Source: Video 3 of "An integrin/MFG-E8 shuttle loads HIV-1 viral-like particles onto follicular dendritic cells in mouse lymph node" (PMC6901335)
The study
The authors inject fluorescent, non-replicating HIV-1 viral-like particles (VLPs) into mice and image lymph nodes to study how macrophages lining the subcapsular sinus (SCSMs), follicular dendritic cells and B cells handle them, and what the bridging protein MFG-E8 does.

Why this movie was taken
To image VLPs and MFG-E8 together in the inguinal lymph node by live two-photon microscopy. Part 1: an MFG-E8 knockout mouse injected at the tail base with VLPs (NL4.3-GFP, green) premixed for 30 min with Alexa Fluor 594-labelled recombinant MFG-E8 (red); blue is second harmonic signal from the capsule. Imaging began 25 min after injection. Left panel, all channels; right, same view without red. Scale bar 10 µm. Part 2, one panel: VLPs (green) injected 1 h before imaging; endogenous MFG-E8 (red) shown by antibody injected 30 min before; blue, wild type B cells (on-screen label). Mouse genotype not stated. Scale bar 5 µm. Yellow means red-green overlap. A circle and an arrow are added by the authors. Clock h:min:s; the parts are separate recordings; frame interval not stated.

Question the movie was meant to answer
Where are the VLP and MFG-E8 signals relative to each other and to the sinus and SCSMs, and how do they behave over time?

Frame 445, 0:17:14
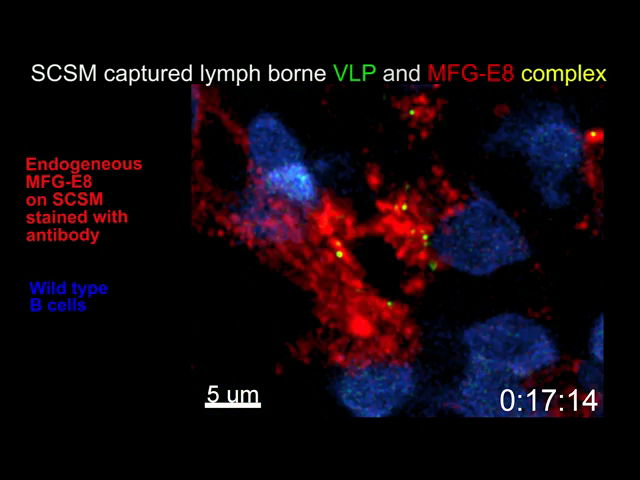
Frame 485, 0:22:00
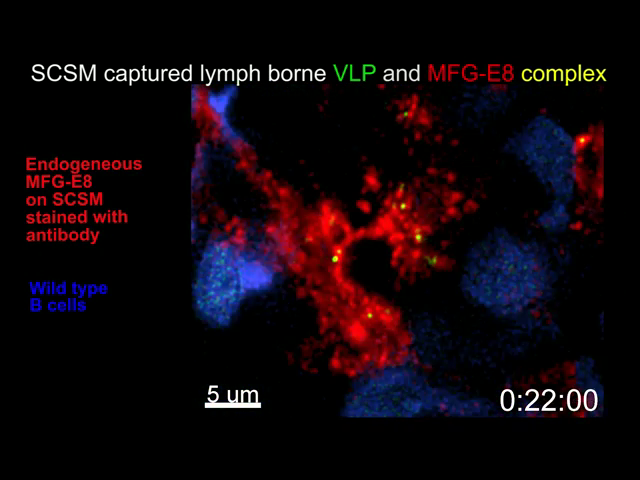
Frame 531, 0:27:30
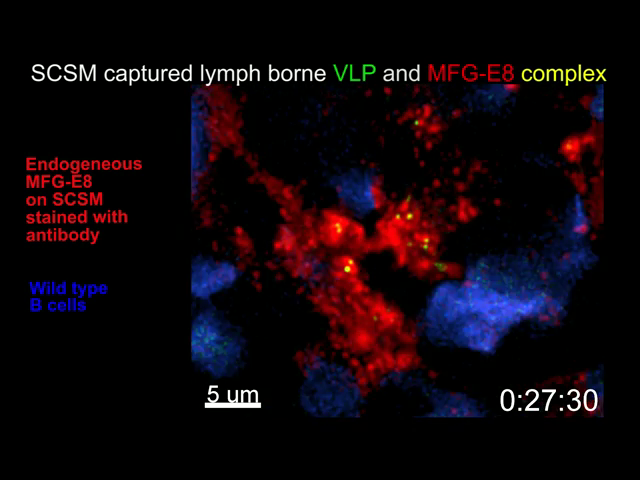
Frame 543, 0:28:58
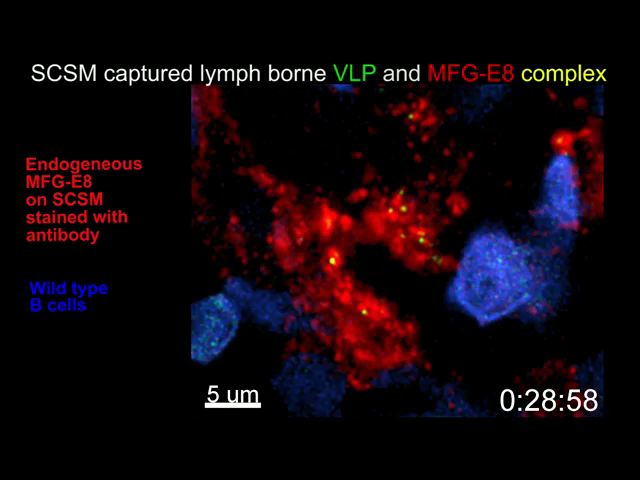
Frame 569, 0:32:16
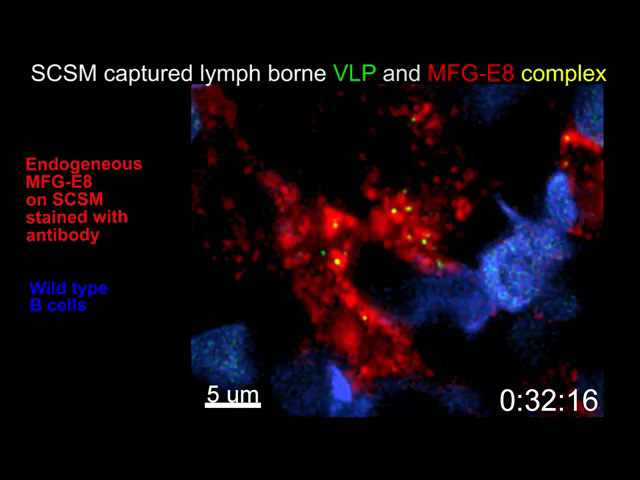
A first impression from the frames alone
B cells gain fine VLP-channel speckle, and its level does not simply follow B-cell brightness. Seen: early B cells look almost free of VLP-channel signal. From about 14:18-17:14, fine specks appear within B-cell outlines and become obvious on several cells by 22:00-32:16. At 27:30-28:14 a very bright, newly prominent B-cell front has few specks, while the dimmer cell behind it looks more speckled. The bright cell then appears to gain specks by 30:04-32:16. Inference: simple bleed-through should follow B-cell brightness, so this mismatch deserves testing. Options are slow uptake of dim VLPs or GFP-bearing fragments, photodamage autofluorescence in long-exposed cells, or rising detector gain and noise. Presence in many cells, including some away from this macrophage, favours an artefact, but my notes dismissed it without testing the brightness mismatch.

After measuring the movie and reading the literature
B cells turn faintly green while being imaged
In one recording, dye-labelled B cells gain a faint green glow; its specks behave like detector noise on a smooth signal and new arrivals start almost without it, so a light-induced artefact, not yet tested directly, is more likely than uptake of virus-like particles.

What cannot be tested comes first. There is no recording without VLPs, without dye or without prior light at this magnification, so the cause stays an inference. A dwell-time test came out mixed.

The reader saw green specks appear in blue-labelled B cells and noticed that they did not follow B-cell brightness. Both points hold in this one recording. After removing the green built into the blue palette, excess at matched blue rises from about 0 to 18-25 by 16-17 min, dips to 4 when fresh cells arrive near 28 min, and ends at 15. Background does not rise and VLP puncta fade, so gain is not the cause.

The specks are not particles. Their pattern has no memory from one image to the next (0.25 against a null of 0.246, 74 pairs; real puncta 0.86), and their variance is proportional to the mean. Both fit photon noise on a smooth glow.

The mismatch follows arrival. From 16:08 on, 14 of 14 newly blue patches, about 7 distinct arrivals by eye, are less green than established cells in the same image; one is practically a tie. In mid-movie it is only 4 of 6. One well-followed arrival climbs from 0.9 to 16.8 at constant blue, unevenly and partly over another cell. Plain bleed-through predicts the opposite.

The evidence against my reading is real. Excess grows with local dwell up to 3-4 min and then falls for the longest-occupied places. Four of 14 tracks lose excess, and only 4 of 7 bleaching tracks gain it. Videos 5, 6, 7 and 9 show no rise (0 of 4), though none is a fair control.

Uptake of VLPs fits worse. The glow fills the one cell measured, is no stronger near the macrophage, and grows by about 99,000 display units from 26:24 to 32:16 while puncta do not fall. Over the whole movie puncta do fall, by about half; bleaching is the likely reason, but transfer is not formally excluded. Contact history was not scored.

I favour light-induced green emission of the dye (eFluor450, inferred from Methods) or of the cell, at 0.72. The source passages and Figures 1, 3, 4, 4 supp 6 and 7 do not report it. Blue-to-green conversion mimicking GFP is known for Hoechst; I found none for eFluor450. The lesson is modest: in this recording, dim diffuse green in B cells should not be read as antigen uptake without an unexposed or VLP-free control.

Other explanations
(1) VLP or GFP-fragment uptake, 0.06. For: real green increase through a GFP filter; excess grows within minutes of arrival; VLP puncta sum fell 99,000 to about 45,000 over the movie while B-cell excess rose, which transfer could also give. Against: specks do not persist; cell-filling; no link with distance to macrophage at 16-22 min (rho 0.01) and lower near it at 28-32 min (E/B 0.003-0.010 within about 2.5 um, 0.063-0.064 at 5-16 um), though the near ones include fresh arrivals; from 26:24 to 32:16 B-cell excess rose about 99,000 units while puncta did not fall (39,600 to 45,200). Contact history untested. (2) Rising gain/noise as cause, 0.02: background flat; 14 of 14 late new patches lower than established cells. (3) Plain bleed-through, 0.03: bright arrivals would be greenest; 14 of 14 late ones are not. (4) Blue bleaching over constant green, 0.04: excess rises at constant blue in the followed cell; but 3 of 7 bleaching tracks lose excess, so not simple. (5) Depth, overlap, rendering, thin leading edges or cell-to-cell staining differences, 0.13: newly blue patches can be cell edges, and part of the bright front's early excess comes from the cell behind (about 7); cannot easily give the field-wide rise from zero.

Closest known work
Nearest: PMC4246133 (opened, passages): Hoechst 33258 bleaches and converts to a green-emitting form, amount proportional to light dose. Same: blue dye giving green. Differs: DNA dye, UV, fixed cells, product excited by blue. PMC6392149 (opened): Hoechst photoconversion mimics GFP-channel recruitment; unstained cells show none. Differs: 405 nm, nuclear. PMC11543600 (opened): photoconversion artefacts, but to bluer emission. PMC4814926 (not opened; abstract): two-photon conversion of cyanine dyes, bluer products. PMC6901335 (opened): source; antigen-specific B cells carry VLPs on the uropod. Left as new: at most a possible instance in a two-photon-imaged blue-labelled B cell, cause unproven.

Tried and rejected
First green-on-blue regression was contaminated by on-screen text; discarded. A monotonic rise: rejected, excess peaks near 17 min and dips as fresh cells arrive. A simple steady dose relation: not supported, excess falls again at the longest dwell (the map follows places, not cells). Automatic tracks (14) merge neighbours and are weak evidence. Bleaching coupled to greening per track: 4 of 7, not supported. Other-movie test: uninformative. Distance bins in a check used 9 px/um; the scale bar gives about 11, so distances here are rescaled.

